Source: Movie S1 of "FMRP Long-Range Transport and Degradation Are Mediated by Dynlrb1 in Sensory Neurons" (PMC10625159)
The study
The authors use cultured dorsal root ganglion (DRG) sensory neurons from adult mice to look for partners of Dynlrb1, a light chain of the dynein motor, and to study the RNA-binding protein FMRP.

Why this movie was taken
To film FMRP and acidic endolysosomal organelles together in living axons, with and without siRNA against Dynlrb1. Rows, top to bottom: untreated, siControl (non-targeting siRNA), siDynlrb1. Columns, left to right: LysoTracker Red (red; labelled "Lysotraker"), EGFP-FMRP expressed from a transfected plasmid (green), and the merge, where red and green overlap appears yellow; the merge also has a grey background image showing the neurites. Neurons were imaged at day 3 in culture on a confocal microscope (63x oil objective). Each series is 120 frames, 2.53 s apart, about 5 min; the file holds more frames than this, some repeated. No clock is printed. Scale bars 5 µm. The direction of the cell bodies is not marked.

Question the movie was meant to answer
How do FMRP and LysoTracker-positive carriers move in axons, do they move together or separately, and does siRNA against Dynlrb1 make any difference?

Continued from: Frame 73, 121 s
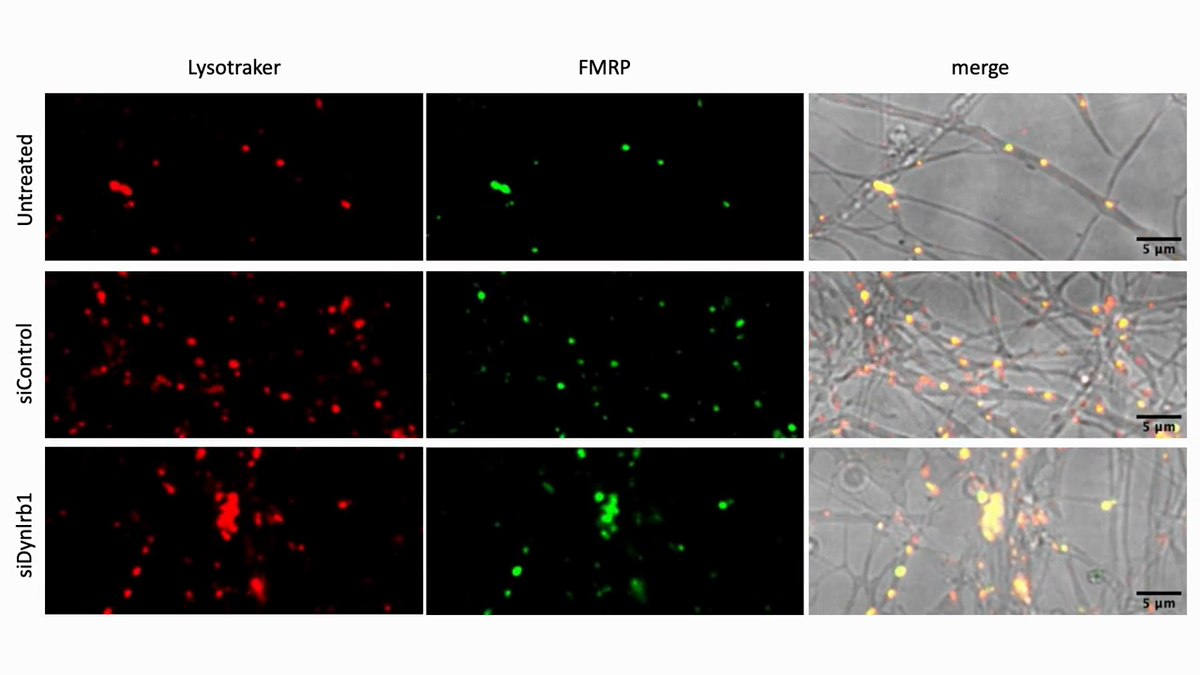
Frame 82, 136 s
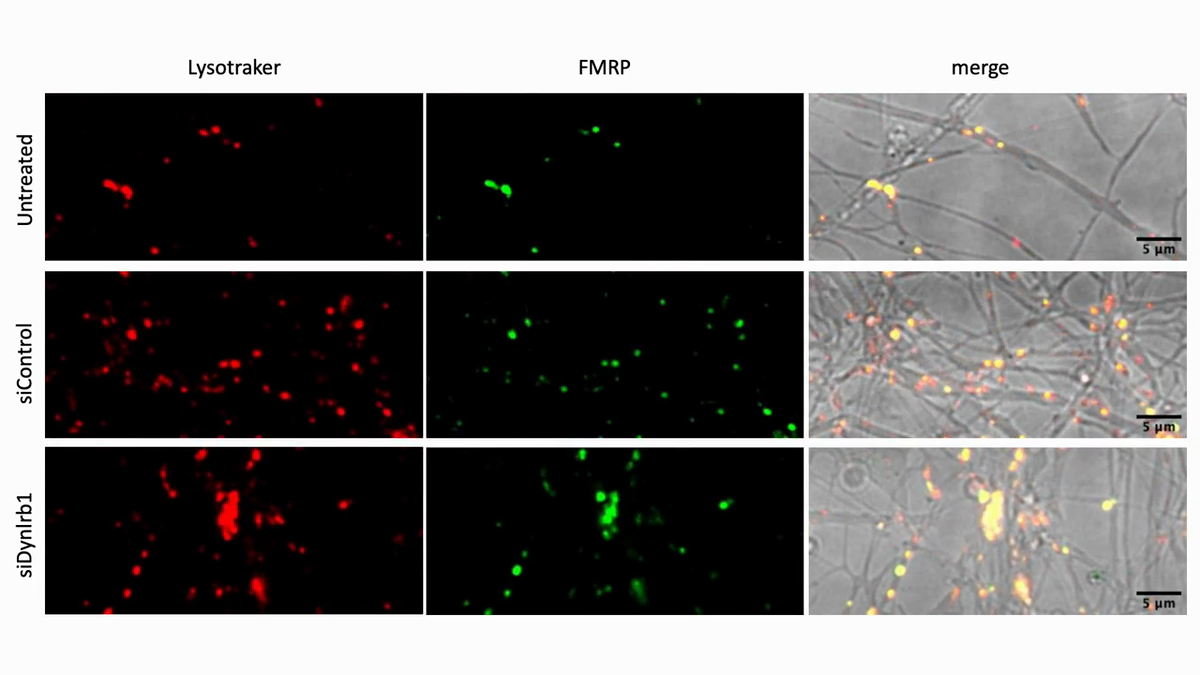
FMRP-bearing endolysosomes in the untreated thick neurite bunch up and then separate, so a shared track does not bind them into one unit. The lead carrier stays put until about 131 s; the second creeps up, while the newcomer covers about 13 µm in 10 s (1.3 µm/s), until all three form one elongated spot. By 136 s they resolve again: two move ahead together and the third trails by roughly 2.5 µm. The front carrier has weak FMRP like the newcomer, so it probably overtook both, and the front carrier's pause may have ended with its motors re-engaging. The docked spot now shows two double-positive lobes nearly 2 µm apart, favouring contact over complete fusion.

In siControl, the carrier that entered by 118 s advances about 5.5 µm with a pause. Another, still until 126 s, runs about 7.5 µm past a slower double-positive organelle.

In siDynlrb1, the main puncta remain fixed, so the mobility difference persists without revealing its cause.

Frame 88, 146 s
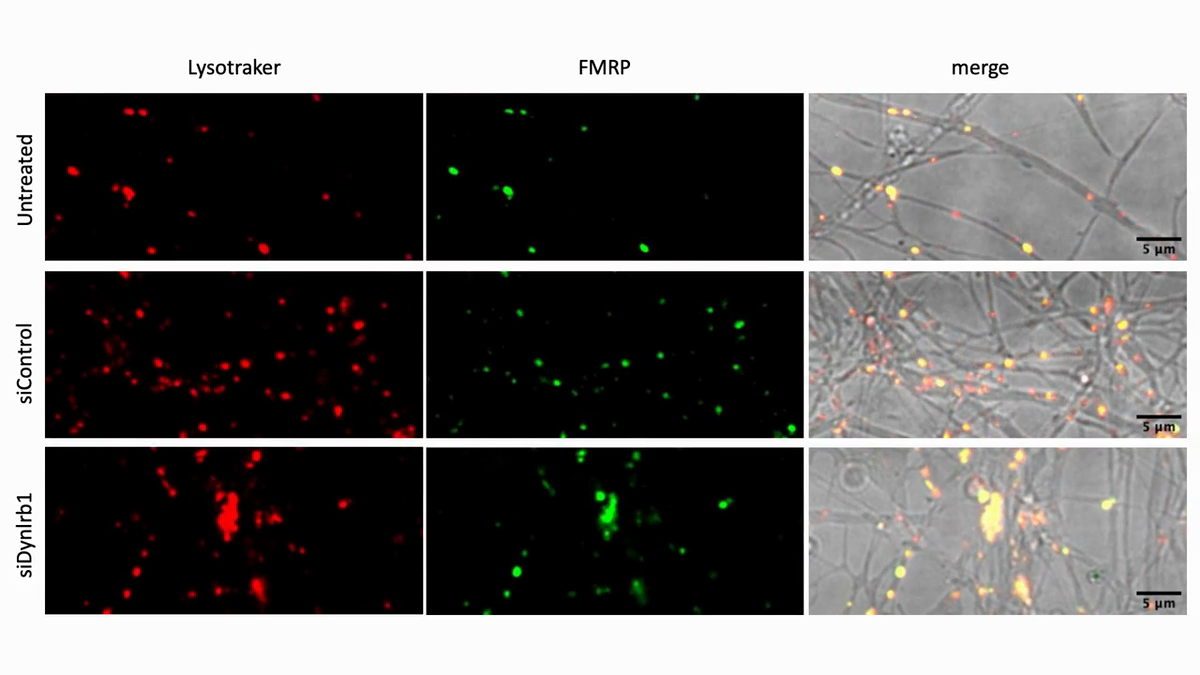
FMRP-bearing endolysosomes in the untreated axons are leaving the meeting point and resuming separate transport. One lobe of the docked spot moves off from about 140 s and travels some 4.5 µm by 146 s in uneven steps, while the other stays behind. Both keep FMRP, so the long docking was more likely contact than stable fusion, although fusion followed by fission would look the same. On the thick neurite, the front pair advances about 8 µm onto a thinner branch, its spacing opening and closing between 1 and 2.5 µm, while the third carrier lags. A LysoTracker carrier with only faint FMRP runs behind them at roughly 2 µm/s, and a large double-positive carrier enters the lower neurite at 145 s. Fast transport therefore does not seem to scale with FMRP load.

In siControl, a bright double-positive spot resolves into smaller ones by 141 s, and one has probably moved about 4 µm by 146 s.

In siDynlrb1, the main puncta remain fixed.

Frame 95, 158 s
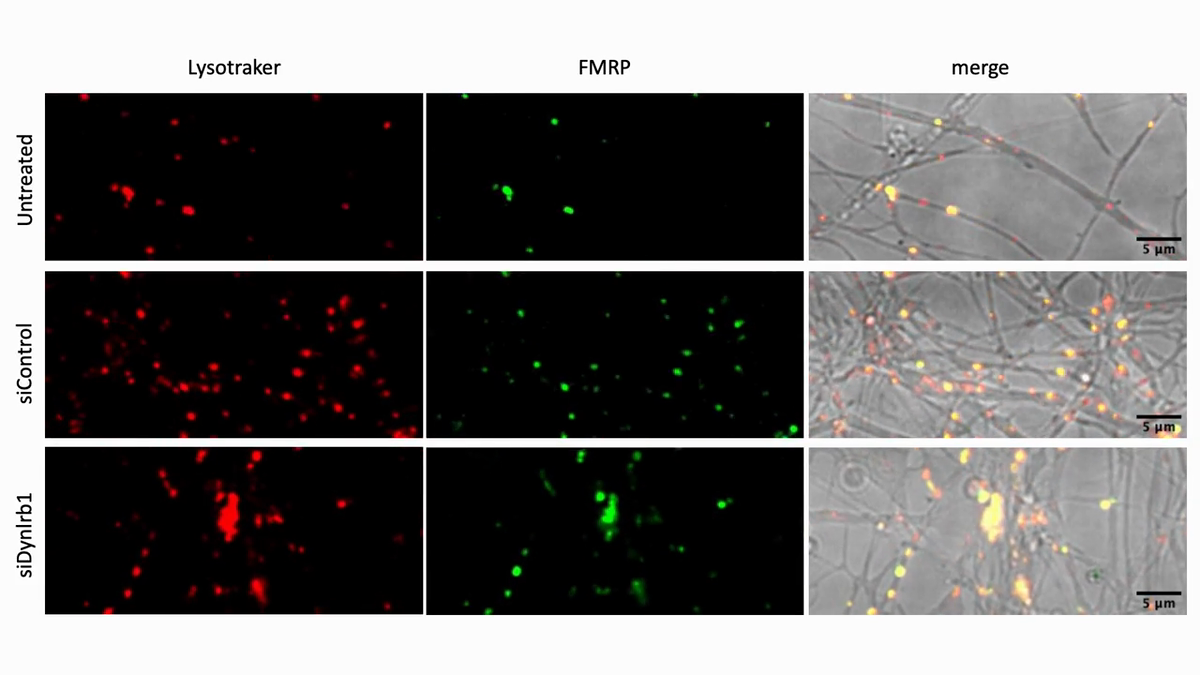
Double-positive endolysosomes in siControl meet and then part, carrying FMRP in both directions. An adjacent pair splits after 151 s: one organelle retreats nearly 2 µm, while the other runs about 6 µm by 158 s. Two others converge into one bright spot at 151 s, then resolve into two that separate to roughly 4 µm. They may have passed or reversed, but lasting fusion is unlikely. Opposing motors evidently serve FMRP-bearing carriers here, though neurite orientation is unknown.

In the untreated axons, the large carrier on the lower neurite covers only about 2 µm by 151 s, then nearly 8 µm by 158 s (about 1 µm/s). A small LysoTracker organelle without visible FMRP, still until about 155 s, then moves ahead of it by about 3.5 µm in the last step, perhaps by coincidence. On the upper branch, the front pair spreads apart before its leader exits, and the third carrier advances at about 0.3 µm/s.

In siDynlrb1, the main puncta remain fixed, so the contrast now extends across frequent control encounters and departures.

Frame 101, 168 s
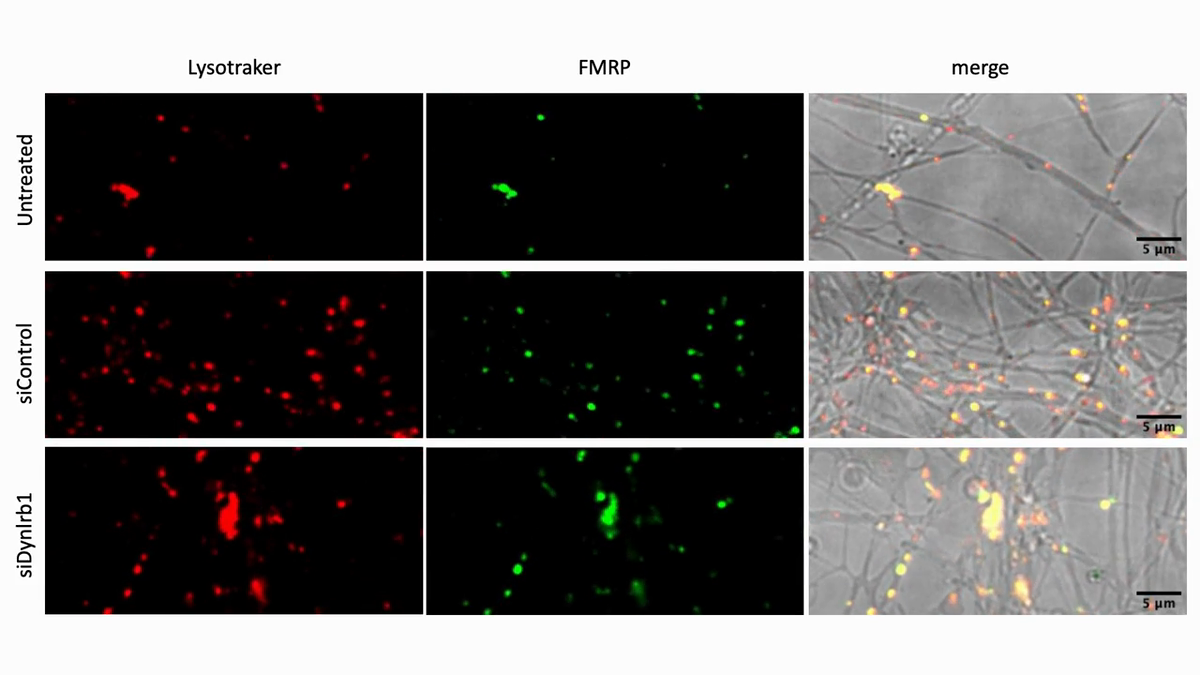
The untreated lower neurite seems to have a local stopping place for FMRP-bearing endolysosomes. The large carrier runs about 5.5 µm at a steady 1.1 µm/s, reaches the stationary double-positive cluster by 163 s and stays there, apparently where the earlier carrier docked. A neurite crossing lies close by, so disrupted microtubules or crowding might hold carriers, though organelle tethering is equally possible.

Elsewhere in the untreated field, a weakly FMRP-positive carrier travels 8 µm along a side branch toward the thick neurite, and a faster one follows from 163 s (about 1.3 µm/s). A LysoTracker carrier with barely detectable FMRP covers a similar 8 µm on the thick neurite, while the brighter third carrier creeps only 1.5 µm, again separating speed from FMRP load.

In siControl, one double-positive carrier stays put until 161 s, moves nearly 4 µm and slows after 165 s; another steps about 2 µm and stops.

In siDynlrb1, the main puncta remain essentially fixed.

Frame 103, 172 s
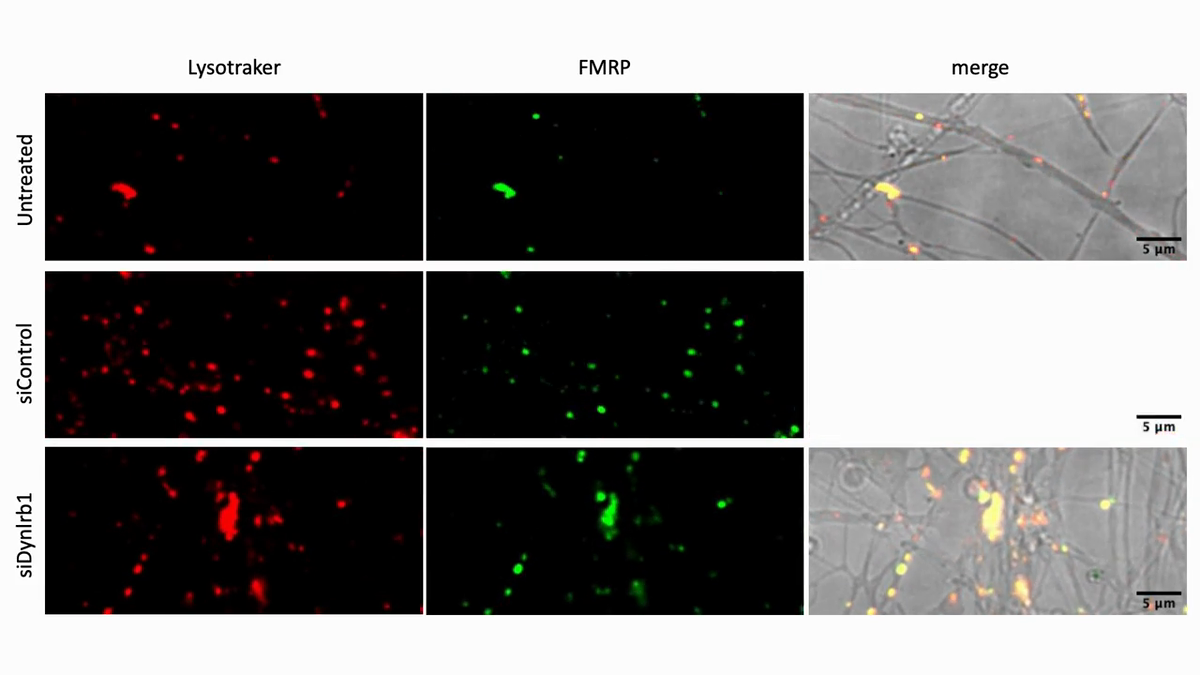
FMRP-bearing endolysosomes in the untreated axons are mostly slow over this single acquisition interval, and a faster carrier is catching a slower one on the side branch. The follower covers about 3.8 µm (roughly 1.5 µm/s) while the leader advances about 1 µm, so their gap shrinks from about 4 to 1.3 µm. This again suggests independent motor engagement on a shared track. On the thick neurite, the bright third carrier creeps about 0.6 µm, while a LysoTracker organelle with barely detectable FMRP moves about 1.3 µm. The docked cluster becomes a smoother, curved body, probably organelles repacking in contact, though fusion is not excluded.

In siControl, two bright double-positive carriers each step about 1 µm, with matching shifts in both signals. The merge image drops out here, so the neurites they follow can no longer be checked, but both separate channels show that transport continues.

In siDynlrb1, the main puncta remain fixed, so the contrast persists even during slower control movement.

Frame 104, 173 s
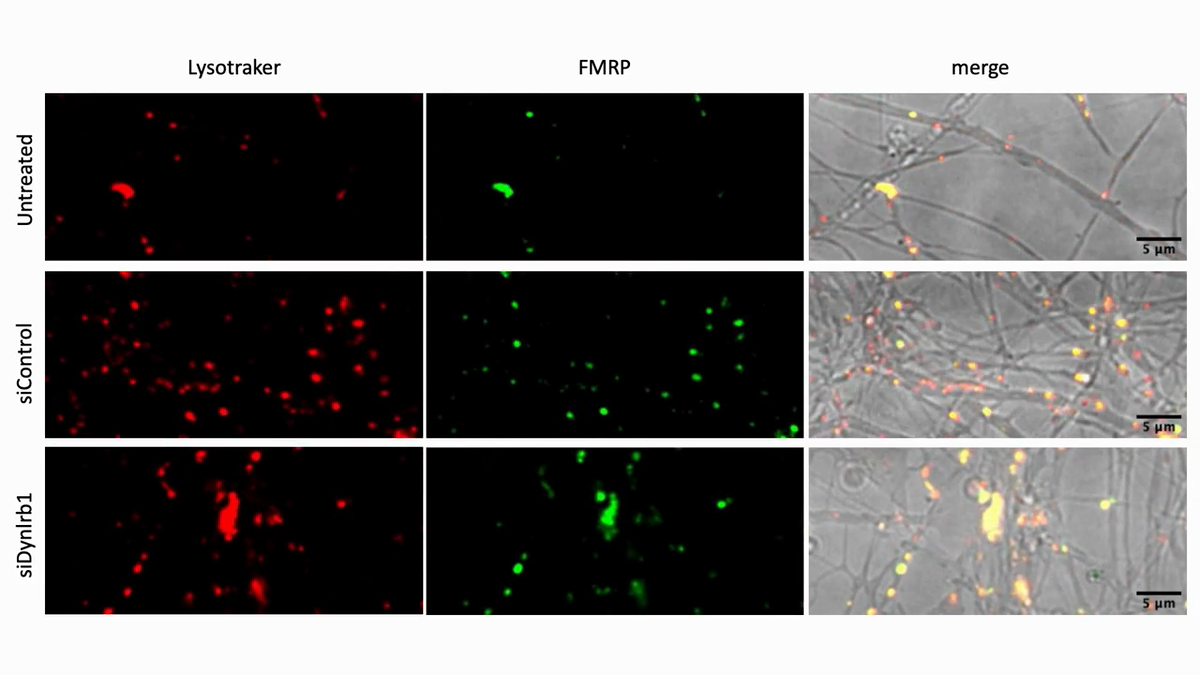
FMRP-bearing endolysosomes in the untreated side branch meet as the faster one catches the slower. The follower covers about 1.5 µm while the leader stays put, and the two become a single spot. Contact, fusion or simple overlap all fit, although earlier pairs later came apart again.

On the thick neurite, a LysoTracker organelle with barely detectable FMRP appears to sprint about 3.5 µm (roughly 1.4 µm/s over one acquisition interval), whereas the FMRP-rich carrier advances only about 0.7 µm. Below the docked cluster, a double-positive spot resolves into two about 1.2 µm apart, the nearer one mostly LysoTracker. Organelles in contact probably parted here too, although fission is possible.

In siControl, one double-positive carrier steps just over 1 µm with both signals shifting together, and another moves about 0.5 µm. The merge is back and places them within the dense neurite mesh.

In siDynlrb1, the main puncta remain fixed.

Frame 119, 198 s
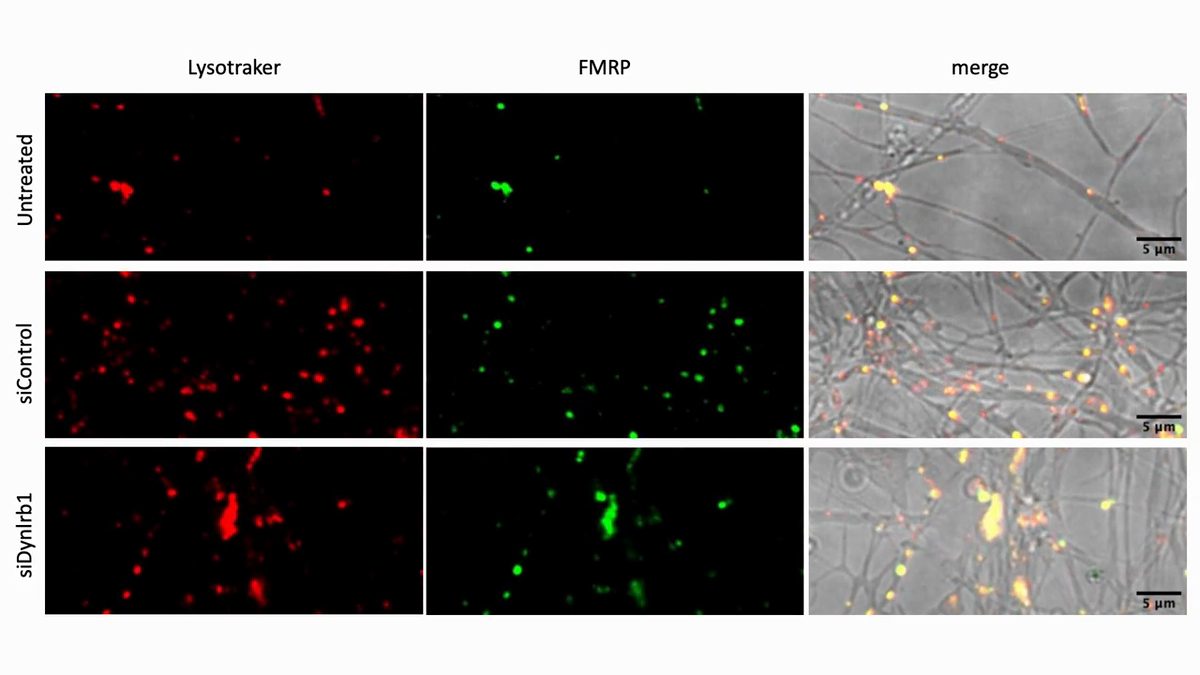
FMRP load and speed come apart most clearly on the untreated thick neurite. The FMRP-rich third carrier creeps only about 3.5 µm in 25 s, while a LysoTracker organelle with little FMRP draws level by 190 s, then runs ahead about 5 µm in 5 s; a second apparently overtakes it by 198 s. Motor engagement therefore seems set carrier by carrier. A double-positive organelle enters at about 178 s from the far end and covers roughly 11 µm in uneven steps (mean 0.6 µm/s). The pair that met on the side branch looks like two again at 182 s and leaves, favouring contact over fusion. At the docked cluster, a small organelle with weak FMRP arrives after 195 s as another emerges beyond, possibly the same one passing through.

In siControl, one double-positive carrier creeps 3 µm, another travels about 4 µm to the field edge, and a third speeds up after 187 s, running about 7.5 µm in 10 s with its FMRP.

In siDynlrb1, the main puncta remain fixed, but two dim organelles travel: one enters along the field edge and advances about 3.5 µm, and a LysoTracker organelle without visible FMRP moves over 4 µm from 182 s. Residual transport persists in thin neurites.

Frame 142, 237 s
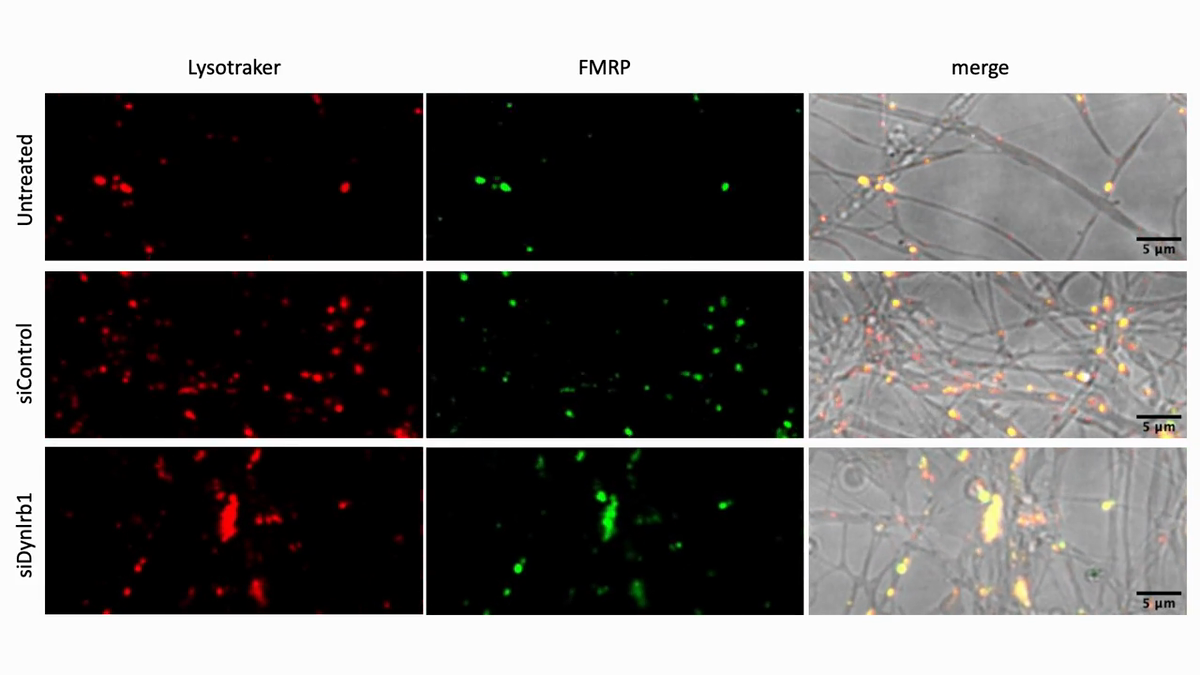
FMRP-bearing endolysosomes in the untreated axons travel far in both directions. The weakly FMRP-positive carrier on the thick neurite covers about 24 µm and passes the crossing (up to about 1 µm/s). From 220 s a small double-positive carrier on the same neurite runs the other way, about 32 µm in 15 s (mean 2.1 µm/s, slowing as it goes), the fastest run so far. Opposite motors, kinesin and dynein, therefore probably both move FMRP here. A heavy FMRP load is no bar to speed: a large FMRP-rich carrier on the side neurite pauses until 224 s, then runs about 11 µm in 13 s. The docked lobes part to about 3 µm by 205 s and both keep FMRP, favouring reversible contact.

In siControl, a bright double-positive carrier moves about 4 µm by 212 s, then creeps 2 µm more.

In siDynlrb1, the brightest puncta hold, and one organelle shifts 2–3 µm within a cluster. The carrier at the field edge climbs about 10 µm at a mean of 0.25 µm/s, and the FMRP-negative LysoTracker organelle goes about 6 µm further by 205 s, then shuttles over a few micrometres. Dynlrb1 siRNA therefore leaves some long-range motility, whether from residual dynein or kinesin.

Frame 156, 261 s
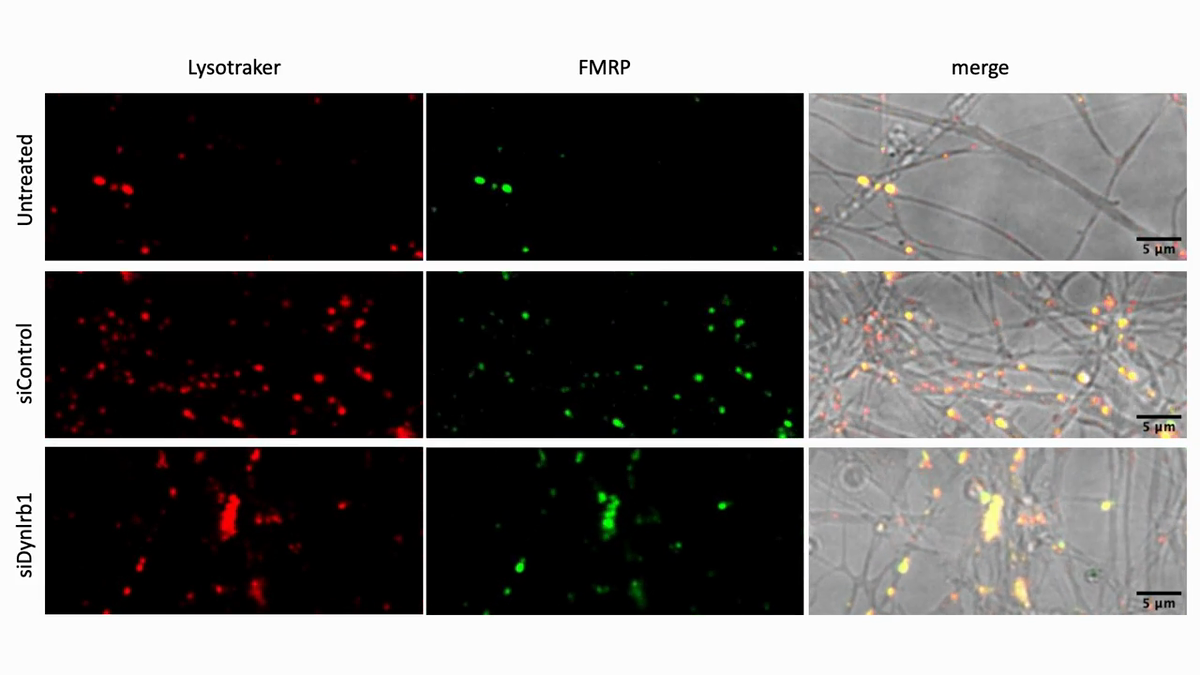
FMRP-bearing endolysosomes in the untreated axons still differ sharply in motility. The FMRP-rich carrier on the side neurite accelerates from about 0.5 to 1 µm/s, covers about 9 µm and leaves the field by 252 s, while the two docked lobes stay about 3 µm apart. A small double-positive organelle leaves from beside the docking site at 243–253 s, covering nearly 8 µm at up to 1.3 µm/s, and another moves off along a crossing branch after 256 s, so that site does not block traffic. Other weakly FMRP-positive organelles enter and slow almost immediately.

In siControl, a touching double-positive pair separates after 246 s: one organelle stays, the other travels nearly 7 µm with its weaker FMRP. Another carrier moves about 3.5 µm, reaches a neighbour at 252 s and remains distinguishable beside it at 261 s, favouring contact over fusion.

In siDynlrb1, a mostly LysoTracker organelle separates from a cluster by about 2 µm, then stops by 249 s, and the carrier at the field edge runs a last 5 µm and leaves by 253 s. The main puncta stay fixed, so motility there is sparse, with most organelles parked and a few still travelling.

